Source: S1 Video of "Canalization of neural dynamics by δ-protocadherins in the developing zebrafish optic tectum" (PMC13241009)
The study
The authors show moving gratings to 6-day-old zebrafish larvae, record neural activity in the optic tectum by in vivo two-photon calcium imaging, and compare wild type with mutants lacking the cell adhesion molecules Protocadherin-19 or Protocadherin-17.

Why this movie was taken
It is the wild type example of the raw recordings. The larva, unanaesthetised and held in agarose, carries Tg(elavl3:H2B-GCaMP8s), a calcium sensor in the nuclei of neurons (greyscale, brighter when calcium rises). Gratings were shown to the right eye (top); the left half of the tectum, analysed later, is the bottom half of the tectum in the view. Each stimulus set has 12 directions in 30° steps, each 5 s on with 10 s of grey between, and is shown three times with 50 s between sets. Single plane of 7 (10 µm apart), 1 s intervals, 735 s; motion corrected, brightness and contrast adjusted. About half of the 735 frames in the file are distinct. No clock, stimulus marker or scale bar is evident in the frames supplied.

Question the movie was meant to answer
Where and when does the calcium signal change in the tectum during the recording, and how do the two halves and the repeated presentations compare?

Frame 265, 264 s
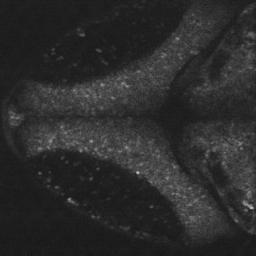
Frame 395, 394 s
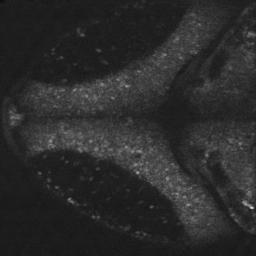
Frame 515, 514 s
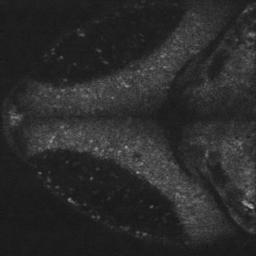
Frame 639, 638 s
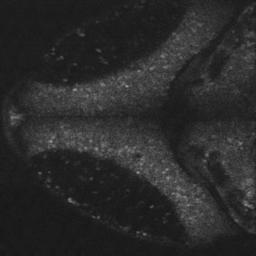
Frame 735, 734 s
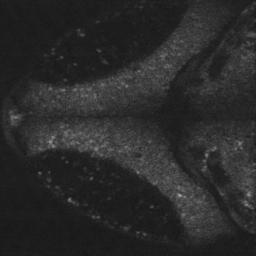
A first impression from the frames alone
The 498 s rise falls at a protocol position that also evokes responses in the mutants before the other sets. Earlier notes give mutant responses at 36, 55, 268, 284 and 512 s, and a shared one near 498 s. Counting from the set onsets (about 65, 295, 525 s), 36, 268 and 498 s lie 27 to 29 s before a set, and 55, 284 and 512 s lie 10 to 13 s before. Two unreported display events, such as a luminance change or stimulus loading, may therefore recur before every set. This wild type larva clearly answers only one of them, so responsiveness to the event may vary with state, genotype or individual. If real, the pauses are not clean baselines, and they may affect recovery before the large opening responses. The mutant times come from the notes, not from the frames here.

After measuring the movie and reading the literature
Fish brains react during supposedly blank pauses
In three of three mutant recordings the visual midbrain on the stimulated side becomes active twice before every set of moving stripes, starting about 30 and 15 seconds ahead, so something not described in the paper probably reaches the eye in the pause; the paper's own Figure 1 shows similar paired events, while the wild type movie shows only one weak rise in six possible places.

What is untested comes first: nobody outside the laboratory can see here what the display did in the pauses. No log, code or photodiode was available. The responses are seen; their cause is inferred.

The reader proposed that a small rise at 498 s in the wild type movie falls at a fixed protocol position, and that two unreported events precede every set. The second part holds in the mutants; the wild type movie is the weakest place to see it.

In three of three mutant larvae the left tectum responds twice before each set, peaking 29-25 s and 15-9 s ahead. Of 18 expected events, 17 exceed every clean control window in the whole left tectum and 18 in its middle. The exception is one second event in S2. The steps are comparable with those to the first grating. The same pixels respond in 17 of 18 set pairs. The right tectum changes little, as expected if something reaches the right eye. Sideways image shifts are at most 0.3 pixel. Both events precede the first set too, so learning the cycle cannot explain them.

In the wild type larva only one of six expected events exceeds control: the 498 s rise, 2.3% in the whole left tectum and 5.3% in its middle, against control maxima of 0.6% and 1.3%. Its pixel pattern repeats in none of six set pairs, whereas grating patterns in that fish repeat at 0.64-0.81. The rise is real, but whether it is the mutant event or spontaneous is about even.

The Methods describe 50 s between presentations and no stimulus in them. Yet Fig 1E-F plots paired peaks before trials 2 and 3 in an example larva, inferred to be wild type; some cells seem to answer only one of the two. Against that hint of two different stimuli, the two event maps are alike in two of three mutants. The passages read do not comment on the peaks, and the dynamics figures opened show the 180 s trials only.

A luminance step, reloaded window, static pattern or extra grating all fit. Tectal responses to dimming are known, although one study found no flash response in the cell layer. A shared episode from 16 s before set 1 in the mutants could be a start-up sequence (inference).

For these mutant recordings the pauses are not clean baselines. Whether they alter the opening grating responses is untested, and no genotype claim follows from one wild type plane.

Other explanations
1) Spontaneous tectal activity: against, 17-18 of 18 events at fixed positions and maps that repeat. Under 2% for the mutants; about 50% for the single wild type rise at 498 s, whose map does not repeat.
2) Anticipation of the 230 s cycle: against, both events precede set 1 in 3 of 3 mutants. About 1%.
3) Movement, focus or brightness artefact: against, shifts at most 0.3 px and left-sided. z-motion was not measured directly; image correlation to the reference does dip at some events, which the activity itself can produce. About 2%.
4) Non-visual cue from the rig (sound, vibration, stray light): fixed timing fits; the left-side bias argues for the right eye. About 8%.
5) Mutant-specific response: against, Fig 1E-F shows paired events in a larva that I infer to be wild type; the caption does not give genotype. For, the only wild type movie gives 1 of 6. About 6%.
6) The S1 larva had a different display state, or its responding cells lie in another plane (one of seven is shown): not excluded, not testable here.

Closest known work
Nearest: PMC13241009 (source, opened in part). Same: Fig 1E-F plots the paired pre-trial events. Left as new: only that they recur at fixed times in all three mutant movies, are left-sided, and are nearly absent from the wild type movie.
PMC8568047 (opened, passages): loom, checkerboard and dimming stimuli in larval zebrafish; dim-sensitive neurons exist but are rarer, and neurons answering both movement and dimming are concentrated in the tectum. Same: non-grating screen changes drive tectum. Differs: deliberate, documented stimuli.
PMC4548223 (opened, passages): light and dark flashes evoke tectal neuropil responses. Differs: deliberate flashes, and no significant response in the periventricular cell layer, which counts against a simple flash account since here that layer responds (different sensor).
PMC3432856 (opened, passages): responses to moving bars; no pause events in the passages read.
PMC7694941, PMC8777272, PMC7550190: abstracts only.

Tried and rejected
First control windows overlapped the E1 rise (most in S2) and made S2 look no better than control; clean windows were rerun. Projector light leak as a stimulus marker: the background carries no grating-locked signal, so it neither dates nor excludes display changes. Matching event maps to the 12 gratings: in S3 and S4 r reaches 0.54-0.68 with several directions, none dominant, so a hidden grating is neither named nor excluded. A third event at -50 s: before set 1 only in the mutants. Digitising Fig 1E: file not reachable, so times are by eye. Fig 1 trials start earlier than 65 s, but its axis ends near 720 s and early frames may be dropped, so this is not used as proof of locking to the stimulus rather than the scanner.

